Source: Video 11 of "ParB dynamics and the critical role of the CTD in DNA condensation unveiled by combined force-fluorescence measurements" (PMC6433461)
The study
The authors combine lateral magnetic tweezers with TIRF microscopy to control the force on single DNA molecules while watching the Bacillus subtilis protein ParB bind them. They study ParB binding, DNA condensation and the effect of ParB's free C-terminal domain (CTD). Everything is in vitro with purified protein; there are no cells.

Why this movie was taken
It is a comparison for the condensation experiments with CTD. It shows 250 nM full-length ParB labelled with Alexa Fluor 488 (ParB-AF), without CTD, at a force the text describes as non-permissive for condensation (about 1 pN in this setup; exact value not given for this movie). A DNA of about 24 kbp lacking parS is anchored to the coverslip at one end and attached to a 1 µm magnetic bead at the other. Green (false colour) is ParB-AF; the DNA itself is unstained. Beads can also fluoresce, through extra DNA coated with ParB-AF. Single panel; no scale bar. Printed clock 0:0 to 0:49, probably min:s; playback 5X accelerated.

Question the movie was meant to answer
How is ParB fluorescence distributed along a DNA molecule held at this force, and does it change over time?

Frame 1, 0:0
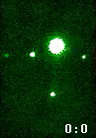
The system is a single DNA molecule of about 24 kbp, tethered to the coverslip at one end and pulled sideways by a magnetic bead, in a bath of 250 nM ParB-AF. In *B. subtilis*, ParB loads at parS and gathers surrounding DNA into a partition complex. Other work shows that ParB dimerizes through its CTD, which also binds DNA without sequence specificity, and that further ParB–ParB contacts bridge distant segments into a condensed network. This DNA lacks parS, so any coating should reflect nonspecific binding. Tension opposes bridging by keeping segments apart, so the experiment asks whether ParB can bind along DNA held too taut to condense, and whether its distribution changes.

At the start, ParB-AF is concentrated on what is almost certainly the bead, the large saturated spot, probably through extra DNA on its surface. Between it and the compact spot below, only a very faint, diffuse trace rises above background, so ParB on the tether is sparse, still loading or poorly lit by the evanescent field; the unstained DNA cannot distinguish these. The lower spot may mark the anchor, but it could be surface-stuck ParB, as the isolated side spots probably are. If it is the anchor, its wide separation from the bead fits an extended, uncondensed molecule.

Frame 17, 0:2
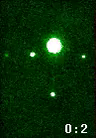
The DNA stays extended and shows no condensation. The bead swings sideways over a range of about 10% of the tether length, out one way and then back past its starting point, while its distance from the lower spot stays within 1-2%. This is the thermal motion expected of a bead on a taut, flexible polymer: tension restrains it more weakly across the DNA than along it. The sideways scatter here, nearly 3% of a tether about 7 µm long, roughly fits a force a little below 1 pN. The swings are therefore not evidence of ParB pulling on the DNA.

The lower spot and side spots stay put, as surface-fixed material should. A faint thread of ParB-AF, intermittently visible, runs from the lower spot toward the bead, which strengthens the case that this spot marks the anchor. The thread comes and goes near the noise level, so I see no net loading or clustering. Sparse, exchanging ParB could explain this, as could DNA moving in and out of the evanescent field; two seconds cannot separate them.

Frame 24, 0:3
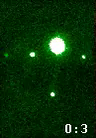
The DNA remains extended and uncondensed. The bead moves a few percent of the tether length to one side and mostly stays there, yet its distance from the probable anchor varies by only about one percent, back and forth. Bridging that took up even about 1 kb would shorten the molecule by roughly 4%, so any ParB–ParB contacts forming now take up little or no DNA at this tension. The sideways shift is still within the thermal range, although slow drift or flow could add to it; a single second cannot rule these out.

ParB-AF on the tether remains near the detection limit: a diffuse trace shows again above the anchor, but it neither builds up nor gathers into a focus. This is what sparse, nonspecifically bound ParB would probably look like on DNA too taut to bridge, though poor illumination of the DNA could hide a denser coating. The bead's saturated signal cannot report loading there.

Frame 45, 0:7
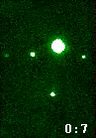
The DNA still shows no lasting loss of length, so ParB is not condensing it, but its length now fluctuates more. The distance from bead to probable anchor falls about 3% below average early in the interval, recovers over about a second, then dips twice more for single moments, once rebounding by 5% in the next image. DNA at this tension should fluctuate lengthwise by just under 1% from thermal motion alone, and dips should be larger than extensions because a nearly straight molecule stiffens when stretched. Bead rotation and uncertainty in locating a saturated spot add to this, so short-lived ParB bridges are possible but not needed.

The bead also swings over 8-9% of the tether length sideways, back and forth, which argues against steady drift or flow and favours thermal motion.

A faint ParB-AF trace lies along the line from anchor to bead in several moments, but no focus forms and it does not brighten. The bead's signal rises and falls, and is low now, probably because its height in the evanescent field fluctuates. The brighter surface-fixed spots have begun to lose signal, probably by bleaching; the tether's trace has not, as would happen if bound ParB is replaced from the bath.

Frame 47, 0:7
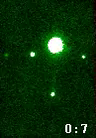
The DNA stays extended, with no sign that ParB is gathering it. Within this fraction of a second the bead swings about 6% of the tether length sideways, back toward the line through the probable anchor. It ends 1–2% farther from the anchor, the opposite of what bridging would do. Both movements are about what thermal motion predicts near 1 pN, so the slight lengthening need not mean that ParB bridges have released DNA.

The ParB-AF signal on the bead jumps while the bright surface-fixed spots hardly change. This argues against a change in overall illumination, and it is too abrupt for loading, so the bead has probably dipped deeper into the evanescent field. The thread of ParB-AF then shows more clearly above the anchor, without a focus. Because it lags the bead's brightening, the bead's height alone may not explain it; noise or a few exchanging ParB molecules remain possible. I still see no lasting gain in coating.

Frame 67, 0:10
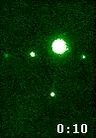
ParB still does not shorten the DNA over these three seconds. The bead wanders over about 6-7% of the tether length for most of the interval, then within a fraction of a second swings 8-9% sideways. Its distance from the probable anchor mostly stays within 2% of average, apart from brief dips, without a trend. The bead ends about two standard deviations from its resting direction, toward the edge of the thermal range near 1 pN, but the speed is plausible: I estimate that a bead on such a tether relaxes sideways in roughly a tenth of a second, or somewhat longer near glass. A ParB bridge need not be involved.

The ParB-AF thread on the tether remains intermittent, without a focus or lasting gain. The probable anchor spot, by contrast, has now lost about 15-20% of its starting signal, and the brighter side spots about 10%, probably by bleaching. The tether keeping its faint signal under the same light would fit bound ParB being replaced from the bath. A faint speck beside the bead stays roughly in place as the bead swings against it, so it is probably surface-held ParB, perhaps on loose DNA, rather than a cluster on the tether.

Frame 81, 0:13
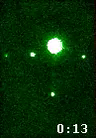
ParB still fails to gather the DNA, which behaves as a taut molecule. The bead moves across the tether by about 9% of its length, first wavering and then swinging faster toward the line through the anchor. Its distance from the anchor stays within about 2% and finishes where it began. This is the return leg of the earlier large swing, so that excursion was reversible and probably thermal, not a bridge holding the bead aside.

ParB-AF on the tether is no stronger than before: patches appear above the anchor and midway on the anchor-bead line, and a short tail below the bead recurs while pointing toward the anchor, but averaged over these two seconds the thread is as faint as in earlier seconds. This fits sparse ParB on the extended DNA at a steady level, with no sign of loading; part of the tail could be loose coated DNA on the bead or its glare. The speck beside the bead reappears near its former place as the bead moves away, supporting surface-held ParB.

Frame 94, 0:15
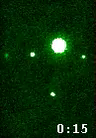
ParB still leaves the DNA taut and uncondensed, and the bead moves as thermal motion predicts. It swings to one side, returns, and reverses several times in about two seconds, then ends about 9% of the tether length to the side of its starting point. Its positions scatter by roughly 3% of that length, close to the 2-3% I estimate for about 1 pN, though the sample is small. Such quick reversals leave little room for a lasting bridge holding the bead aside. Its distance from the probable anchor stays within about 1-2% and finishes slightly longer, again the opposite of condensation.

The ParB-AF trace between bead and anchor appears, fades and reappears. Now a faint patch above the anchor lies along the newly tilted tether. That modestly strengthens the case that ParB coats the mobile DNA rather than the glass, but it remains near the noise level, with no focus or sustained brightening to indicate growing occupancy.

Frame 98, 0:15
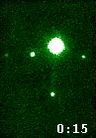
ParB-AF now shows along most of the tether at once: a thin, faint thread runs almost unbroken from the probable anchor to the bead's glare, with no bright focus. This is the clearest sign yet that ParB binds along the stretched DNA without needing parS. Over the same fraction of a second the bead's signal grows, most clearly at the end, while the surface-fixed spots do not brighten. The bead and tether have therefore probably dipped together into stronger evanescent light, revealing ParB already bound. The slowing bead would also smear the DNA less. Fast exchange or noise could contribute, so the brighter thread need not mean new loading.

The DNA stays taut. The bead moves about 5-6% of the tether length back toward the anchor line, quickly and then more slowly, as a displaced bead relaxing under tension could do. Its distance from the anchor falls by only about 1%, within the earlier scatter, so this is not condensation.

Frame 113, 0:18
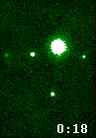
ParB stays spread along the tether without building a focus. The thread fades, almost vanishes, then returns as a nearly continuous line from the probable anchor before weakening again. It returns without the bead's signal growing, so the bead's height alone does not control its visibility. Nor does its strength follow how far the bead has just moved, so smearing of moving DNA is not a sufficient explanation. ParB exchange and local changes in DNA height remain possible, but single images are so close to noise that some of the flicker must be noise. The repeated recovery to about the same brightness argues against progressive loading.

The bead swings across about 8% of the tether length, as thermal motion predicts. Its distance from the anchor first rises to about 2% above average, then drops by about 2% in the last fraction of a second, ending about 1% below its starting value. Lengthwise thermal scatter near 1 pN should be just under 1%, with localisation error of about half a percent on top, so this end point is ordinary. A short-lived ParB bridge is possible but not needed; a lasting bridge would keep the DNA short.

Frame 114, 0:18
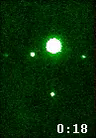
The DNA regains much of the length it had just lost, so the brief shortening in the last note was not the start of condensation. Within a fraction of a second the bead moves about 1% farther from the probable anchor, recovering most of that deficit. A short-lived ParB bridge that let go could do this, but so could lengthwise thermal motion plus error in locating a saturated spot, and a change this small is within their expected scatter. Either way, nothing has held the DNA short.

The bead also swings sideways by about 9% of the tether length, ending nearly in line with the anchor. This is a large but still plausible thermal step for a taut tether near 1 pN.

ParB-AF on the tether is now hard to tell from noise, apart from faint signal just above the anchor and a diffuse skirt below the bead. One weak image is within the thread's usual flicker, so it does not show that ParB has left the DNA; fast motion, a change in DNA height and exchange all remain possible. No focus marks a condensed patch.

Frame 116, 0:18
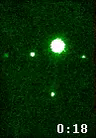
ParB still does not shorten the DNA. Within this fraction of a second the bead swings back out by about 8% of the tether length, covering most of that distance first and then slowing. Its distance from the probable anchor dips by about 1% and recovers, ending within 1% of its starting value. The molecule therefore keeps the length it had just regained, which weakens the case for a bridge and favours thermal motion plus localisation error.

As the bead slows, a weak ParB-AF streak reappears above the anchor, leaning roughly along the tilted tether, although the bead's own signal has shrunk slightly. This again argues that bead height alone does not set the tether's visibility. ParB signal often shows best near the anchor, probably because the DNA there sweeps less and lies closer to the glass in stronger evanescent light, so it need not mean preferential binding. The streak is barely above noise, with no focus or lasting gain.

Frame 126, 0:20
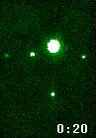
ParB still does not condense the DNA. The bead steps toward the anchor line, lingers there for about half a second, swings back out, then crosses inward by 8-9% of the tether length in the last fraction of a second. Its distance from the probable anchor varies by about 2% and ends near the short side of that range. It had been equally short a moment earlier and recovered, so this is more likely thermal motion plus localisation error than a lasting ParB bridge.

The ParB-AF thread stays faint throughout, sometimes no more than a streak above the anchor, and leans outward with the tether when the bead is far out, as ParB on mobile DNA should. It does not become clearer when the bead lingers, so smearing by moving DNA cannot be the whole explanation; DNA height, ParB exchange or noise probably contributes. The bead's signal drops at the end to its lowest so far, while the surface-fixed spots hold, probably because the bead rises in the evanescent field. In this type of assay beads are known to leave the evanescent field at times when the DNA is under high force (PMC5831119). No focus forms.

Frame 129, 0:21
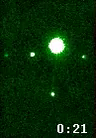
ParB still does not hold the DNA short. Within a fraction of a second the bead ends about 1.5% farther from the probable anchor, reversing the short reading at the end of the last note. Most of this lengthening comes in one step, followed by a slight dip. A small bridge letting go could do this, but thermal motion plus error in locating the saturated bead explains it as well. Sideways, the bead first creeps outward and then swings faster, by about 6% of the tether length overall, still within the thermal range.

The bead's ParB-AF signal rises at once while the surface-fixed spots do not, so it has probably dropped back into stronger evanescent light. The tether's thread stays hard to see at first and then shows faintly, leaning from the anchor toward the displaced bead, as ParB on mobile DNA should. This small recovery is within the thread's usual flicker, so its delay behind the bead says little about what sets its visibility; bead height, ParB exchange and noise all remain possible. No focus forms.

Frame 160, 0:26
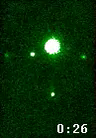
ParB still binds the tether without gathering it, but the DNA becomes slightly shorter on average. During the first two seconds or so its length sits at or just above the earlier average; in the last two it averages about 1% below, with one dip of about 3%. Both edges of the bead's spot shift toward the anchor, so this is more than a changed outline. A loss of 1% equals only about 250 bp. A few small ParB bridges could take that up, but so could a slow turn of the bead, whose radius is about 7% of the tether length, or a rise of the bead that tilts the DNA. A rise alone is unlikely, because the bead would have to lift by about a micrometre, out of the evanescent field, and its signal weakens only slightly.

Sideways, the bead begins well out to one side, as much as 5% of the tether length beyond its usual resting direction, then works inward and ends about 8% on the other side of that direction, nearly in line with the anchor. This is about three standard deviations, the largest excursion so far, but still plausible as thermal motion.

The faint ParB-AF trace turns with the bead, from leaning to nearly upright, supporting ParB on mobile DNA. No focus or lasting gain appears.

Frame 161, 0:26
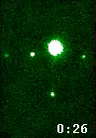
The DNA shortens for a moment, but nothing yet shows that ParB has begun to condense it. Within a fraction of a second the bead ends about 3% closer to the probable anchor, its shortest reading so far because it starts from an already slightly short molecule, while swinging out sideways by about 6% of the tether length. Single drops of about 3% have occurred several times before and reversed. A swing of that size at fixed length would bring the bead closer by only a few tenths of a percent. Both edges of the bead's spot move toward the anchor together, so a changed outline is unlikely to explain it. A ParB bridge taking up several hundred base pairs could, as could bead rotation or a thermal fluctuation at the long tail of a distribution that favours dips over extensions. Only persistent shortening would favour the bridge.

ParB-AF forms a faint streak from above the anchor to about mid-tether, leaning little toward the displaced bead. It has no focus, but that is weak evidence: ParB labelled in the same way condenses DNA uniformly along its length rather than through visible clusters (PMC5831119).

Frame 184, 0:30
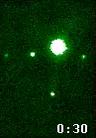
The DNA springs back from its 3% dip, so that was not the start of condensation, but it does not settle at full length. Within a second the bead moves 3-4% farther from the probable anchor, yet its distance keeps flickering and averages about 1% below the earlier mean over these four seconds, touching full length only briefly. A 1% deficit is about 250 bp. Small ParB bridges that form and release could hold it, which would suit transient ParB-ParB contacts seen in other work (PMC10681803, with parS and CTP); a turned bead or slightly more tilted DNA could do the same, and this movie cannot separate them. The deficit does not grow, as condensation should.

Sideways, the bead wavers, then swings out in the last second or two to about 11% of the tether length from the anchor line. That is only 3-4% beyond its usual resting direction, an ordinary thermal excursion.

ParB-AF reappears as a thin trace along the tether and ends as a diffuse streak leaning toward the displaced bead, as ParB on moving DNA should. No focus or lasting gain in coating appears.

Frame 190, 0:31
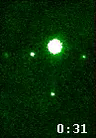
ParB still does not shorten the DNA progressively: its length ends within about 0.5% of its starting value and varies by about 2% in between. It remains about 1% below the average of the first 23 seconds, so the small deficit persists without growing. The bead moves about 6% of the tether length toward the anchor line in a fraction of a second, drifts back out by about 3% and hovers, then moves inward another 4%. This is the thermal return leg of the large excursion.

While the bead hovers, its ParB-AF signal shrinks and the tether's thread fades to a trace above the anchor. Both then recover together, the thread running almost from anchor to bead, while the surface-fixed spots change little. Bead and tether probably rose and dipped together in the evanescent field; over the movie so far the thread does tend, weakly, to be stronger when the bead is brighter. ParB exchange and noise could add to it. The DNA was not short when the bead's signal was weakest, so the bead's height does not explain the small length deficit. No focus forms.

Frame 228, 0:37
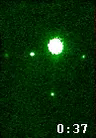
The bead stops swinging and has almost certainly stuck to the glass, so DNA length can no longer show whether ParB is bridging the molecule. Within the first half second the bead's ParB-AF signal jumps, its distance from the probable anchor increases by about 2%, and its sideways motion collapses. For the remaining five to six seconds it stays about 6% of the tether length to one side of the anchor line, scattering sideways by only about 0.2%, where it had scattered by 2.6% before. A bead still free at this tension could not be so quiet, and its steadier, slightly stronger signal fits a bead held low in the evanescent field. The earlier deficit of about 1% in length disappears in the same moment, so that deficit was not an irreversible ParB condensate. A bead that sticks while rolling or being pulled outward could remove it, as could the release of small bridges.

The ParB-AF thread still comes and goes, showing best from the anchor to about mid-tether and then nearly vanishing. Its flicker is as large as when the bead swung, so bead motion and height are not its main cause. Noise, sparse exchanging ParB or local DNA movement in the evanescent field are likelier. No focus or lasting gain appears.

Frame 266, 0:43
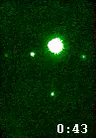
The bead remains stuck to the glass, so DNA length still cannot show whether ParB is bridging the molecule. Over these six seconds the bead scatters by only about 0.2% of the tether length sideways, and its distance from the probable anchor by about half a percent, which is probably the error in locating it. Loose ParB-coated DNA on the bead may help hold it down. Bridging would now raise the tension rather than pull the bead in, although the DNA remains extended.

ParB-AF distribution is the better readout. From moment to moment the thread appears faintly, almost vanishes, returns along much of the tether and fades again to a trace above the anchor. Averaged over these seconds, though, it is a continuous thin line from the anchor to the bead's glare, so ParB lies along the whole visible DNA rather than in moving patches. Its middle stands out about a quarter more sharply than while the bead was swinging, mostly because the DNA no longer sweeps sideways; the total light there has risen little, if at all. The remaining flicker is only modestly larger than that of empty glass beside the tether, so noise, ParB exchange or local DNA undulation could each produce it. No focus or lasting gain marks gathered DNA.

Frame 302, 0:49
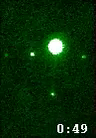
The bead stays stuck and ParB-AF stays thinly spread along the DNA without condensing it. Sideways, the bead moves by less than 1% of the tether length for six seconds. Its distance from the probable anchor is steady until the very last image, where it is 1-1.5% shorter; one image cannot separate a slip of the bead or a changed outline of its spot from a ParB bridge.

The ParB-AF line along the middle of the tether and near the bead holds its strength, but the stretch just above the anchor loses roughly 40% of its signal for several seconds and then partly recovers. ParB leaving and rebinding there could cause this, as could that piece of DNA lifting in the evanescent field. It is the only local change in the line that rises above noise, and no signal gathers elsewhere to suggest clustering.

Over 49 seconds, this molecule shows ParB binding without parS, at a level that does not change overall, although surface-fixed ParB-AF loses 30-45% of its signal, probably by bleaching. The tether probably keeps its signal because bound ParB is replaced from the bath. No sustained shortening appears, which supports tension preventing stable bridging; the stuck phase adds little to that.

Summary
ParB dimers bind DNA nonspecifically, and other work shows that ParB–ParB contacts can bridge distant segments into a condensed network. Tension opposes bridging by keeping segments apart. Here a single 24 kbp DNA without parS is stretched between its probable surface anchor and a magnetic bead in 250 nM ParB-AF. From 0:0 to about 0:31 the bead swings sideways over a range of about 14% of the tether length. Its scatter of 2.6% corresponds to roughly 0.9 pN for a tether about 7 µm long, the force at which related work held such DNA before lowering the force to permit condensation (PMC5831119). The length scatters by about 1%, with brief dips of about 3% that all reverse, the deepest at 0:26, and averages about 1% shorter from about 0:24 to 0:31. At about 0:31 the bead abruptly sticks to the glass, and from then on length no longer tests bridging. A faint thread of ParB-AF runs along the tether throughout and leans with it as the bead moves. It flickers near noise from image to image but keeps the same average strength, while the surface-fixed spots lose 30–45% of their signal.

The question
Largely answered for distribution, only partly for why. Averaged over seconds, ParB-AF forms a thin, continuous line along the visible extended DNA, without a persistent focus, and its mean strength is unchanged from the first third to the last. The strongest single image, at 0:15, shows the same pattern. In the last six seconds the stretch just above the anchor dims for a while and partly recovers, the only local change above noise. Uniform coating cannot be claimed, because height in the evanescent field also sets brightness, and the absence of a focus is weak evidence, because ParB condenses DNA uniformly rather than through clusters (PMC5831119). The stronger evidence against condensation is length: in the companion movie at permissive force the bead travels most of the way to the anchor in about ten seconds, whereas here at least 31 seconds of free motion bring no lasting loss beyond about 1%. This is one molecule at one force, so the movie alone cannot show that tension is what prevents condensation.

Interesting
First, the surface-fixed spots dim steadily while the tether does not. Tether-bound ParB probably exchanges with the bath faster than it bleaches, and the fixed material more slowly. Confidence is moderate: in the companion recovery movie a bleached tether regains about half its signal within tens of seconds, but a surface spot there recovers too, so fixed spots are not simply inert. Measuring bleaching of both at several laser powers would test this.

Second, the DNA averages about 1% short, roughly 250 bp, for the last seven seconds before the bead sticks, and regains that length as it sticks. Small, short-lived ParB bridges could do this, but a slow turn of the bead is as likely; confidence is low. Fast bead tracking, with bare DNA and bridging-deficient ParB as controls, would test it.

Third, the bead becomes immobile at about 0:31. Loose ParB-coated DNA may tie it to the glass; the sticking is convincing, this cause is a guess. Repeats without ParB, with better surface passivation, or with the bead raised would separate ParB-dependent from ordinary sticking.

